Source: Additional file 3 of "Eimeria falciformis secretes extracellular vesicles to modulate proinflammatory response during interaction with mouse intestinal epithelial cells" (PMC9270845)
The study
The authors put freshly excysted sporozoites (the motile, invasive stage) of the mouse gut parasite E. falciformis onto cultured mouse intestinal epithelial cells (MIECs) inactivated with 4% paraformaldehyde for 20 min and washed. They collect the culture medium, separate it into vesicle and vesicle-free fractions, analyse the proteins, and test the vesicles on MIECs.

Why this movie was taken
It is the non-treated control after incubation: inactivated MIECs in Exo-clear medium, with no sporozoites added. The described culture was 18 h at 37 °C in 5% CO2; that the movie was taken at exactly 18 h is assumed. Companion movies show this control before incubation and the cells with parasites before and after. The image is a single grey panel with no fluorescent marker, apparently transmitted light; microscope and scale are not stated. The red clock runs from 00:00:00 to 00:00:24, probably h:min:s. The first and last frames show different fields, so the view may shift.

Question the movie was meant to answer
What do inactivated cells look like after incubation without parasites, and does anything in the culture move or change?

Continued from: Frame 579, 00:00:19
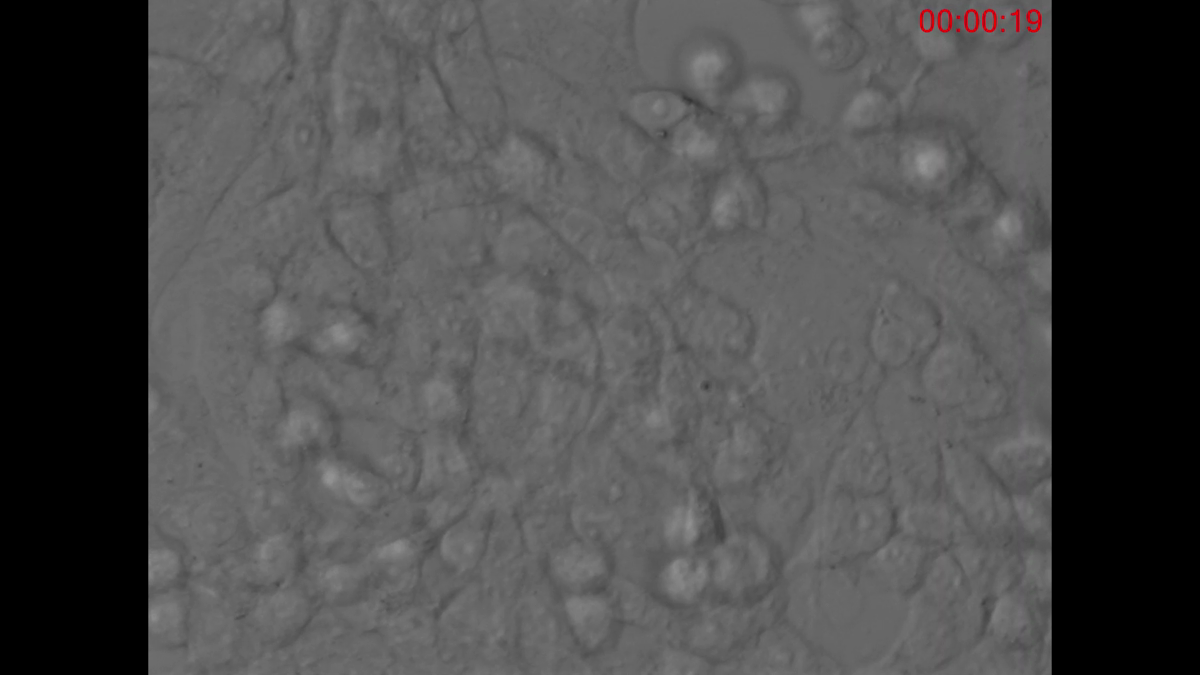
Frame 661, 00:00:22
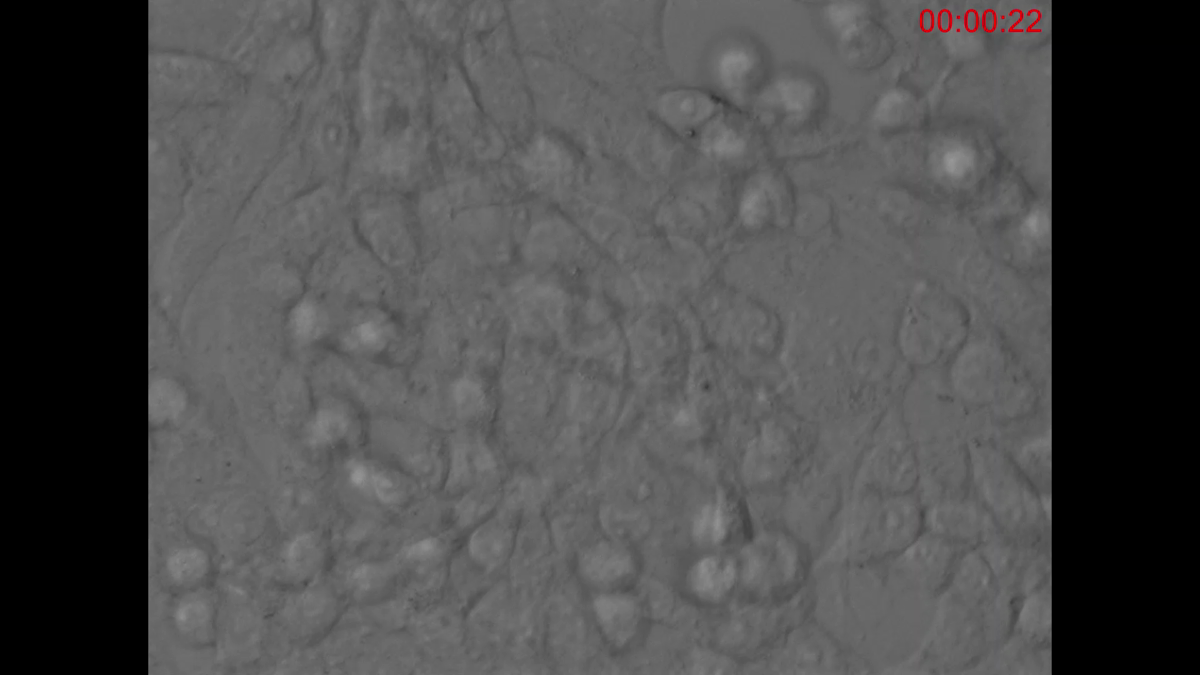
The fixed cells stay inactive: the layer creeps a short way in the first second or so, then almost stops, giving about two seconds to watch the cells bordering the pale area. The rounded cells there keep smooth outlines, and the strand between them keeps its span. In other living or dying cells, actomyosin contraction can push out blebs within seconds to tens of seconds; none swells or retracts here, as expected if crosslinking has disabled the cortex, though two seconds could miss slower blebbing. The lemon-shaped cell keeps its nucleus and central spot.

A dark, narrow wedge lies against one rounded cell in a cluster and travels with it at a constant angle. It could be debris or the shaded side of a steep membrane fold. It neither bends nor glides, and with no sporozoites added it is another parasite look-alike. Over the flat cells, by contrast, a tiny dark rod turns to and fro almost on the spot, as a small particle loosely tethered in the medium would. The sister-like pair of rounded cells seen earlier comes back into view, still touching.

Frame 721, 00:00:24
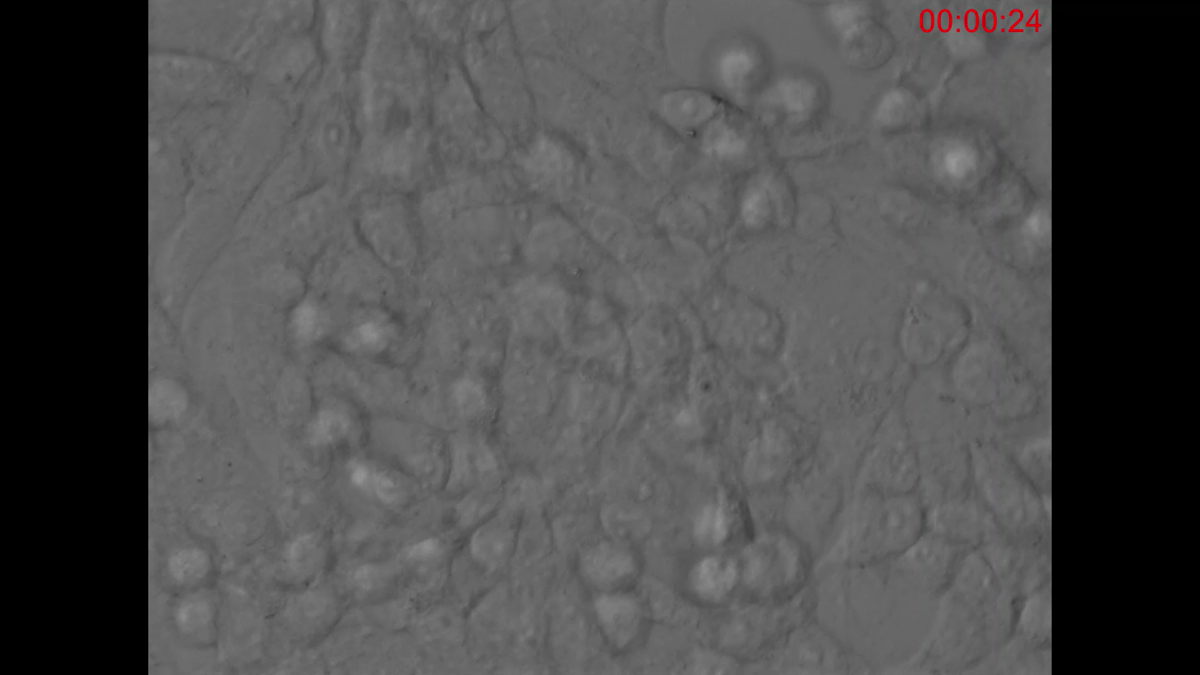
The fixed cells show no change over these last two seconds: rounded cells at the edge of the pale area, the strand between them, the lemon-shaped cell's nucleus and the dark wedge all keep their form and contacts, apart from a tiny common shift of the view. With the preceding pause, this gives about four seconds in nearly the same field without blebbing, visible granule transport or gliding, as expected of cells whose cortex and cytoplasm are crosslinked and which probably have no working ATP-driven motors.

The culture is not wholly motionless. The tiny rod over the flat cells swings by about 45 degrees in under a second and then back by a little more, and a few fainter specks come and go in focus. Swinging both ways with little net travel fits thermal motion of a tethered fragment; a bacterium cannot be excluded by shape, but nothing shows it swimming. Because such jitter is visible here, the steadiness of the cells' larger contents is a real result rather than a limit of the recording.

For the control, the large movements are therefore the view or dish being shifted, the small ones are passive particles, and the rounded cells, pale areas and slender debris are background present without parasites. Slow change over hours, leakage of soluble protein and release of exosome-sized vesicles remain untested by these frames.

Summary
In life, intestinal epithelial cells spread, pull on one another through actomyosin, haul organelles and release vesicles. Paraformaldehyde crosslinks their proteins and stops metabolism, so these cells should offer sporozoites a host surface while secreting little themselves. The movie fits that picture. From 00:00:00 to about 00:00:05, flat cells, rounded cells and their larger granules hold still. From then until about 00:00:20, the view slides, reverses and pauses repeatedly in two directions, and the cells move together without crawling, lagging or visibly detaching, probably anchored by crosslinked surface proteins. During pauses, including about a second and a half around 00:00:10 and again around 00:00:13, and about four seconds before 00:00:24, granules, probable nuclei, fine strands and cell edges keep their arrangement. No cell blebs, and nothing glides. A few minute particles, about a tenth to a fifth of a rounded cell long, do jiggle or pivot, most likely thermally. The layer is uneven: flat and drawn-out cells, clumps of rounded cells, smooth spheres and smooth pale areas recur from field to field. Much of this pattern probably predates fixation.

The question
The movie largely answers the question. It shows clearly what the inactivated cells look like after incubation without parasites: many keep distinct borders, granular interiors and probable nuclei, among rounded clumps, smooth spheres and pale areas (00:00:00, 00:00:11, 00:00:24). For movement over seconds, the still intervals show no cell activity, the shared slides, as at 00:00:05 to 00:00:06, are the view or dish being shifted, and only tiny particles move on their own, passively. For change during incubation, the companion movie taken before incubation helps: it overlaps part of the last field here, and the shared cells, borders, nuclei, wedge and slender debris match in place and form, with no cell lost, swollen or displaced. That fits a crosslinked layer that incubation leaves unaltered. The match is so exact, without even a measurable rotation of the dish, that I cannot exclude the two recordings being closer in time than labelled. Protein leakage and exosome-sized vesicles remain beyond this resolution.

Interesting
1. Smooth, nearly featureless spheres sit on or beside cells (00:00:00, 00:00:06). They may be aldehyde-induced blebs or swollen cells, and if they break up they could add host membrane to the vesicle fraction. I am moderately sure they are cell-derived, but unsure of their origin. Membrane and DNA dyes, imaging before and after fixation, and vesicle counts from parasite-free medium would test this.

2. Minute particles jiggle among the still cells, and a small rod pivots by about 50 degrees near the end (00:00:01, 00:00:22 to 00:00:24). The movement is clear, its passive cause likely, the particles' nature unknown: membrane fragments, debris or possibly bacteria. They are present without parasites, so some particles in the parasite-treated medium may come from the culture itself. Membrane and DNA dyes and particle tracking would tell.

3. Rounded cells cluster in clumps and along the edges of pale areas (00:00:24). They may be dividing, dying or retracted cells caught by fixation, and sporozoites might bind them differently from flat cells. Mitotic and caspase markers, with counts of attached sporozoites per cell type, could separate these. One pale area holds a nucleus-sized disc (00:00:08), so some apparent gaps may be very thin cells; an actin or membrane stain would show this.

4. Drawn-out, pointed cells lie among compact ones (00:00:09, 00:00:11). They could be epithelial cells stretched by tension, or a second, fibroblast-like type, making the host surface mixed. My confidence is low. E-cadherin, cytokeratin and vimentin staining would test it.

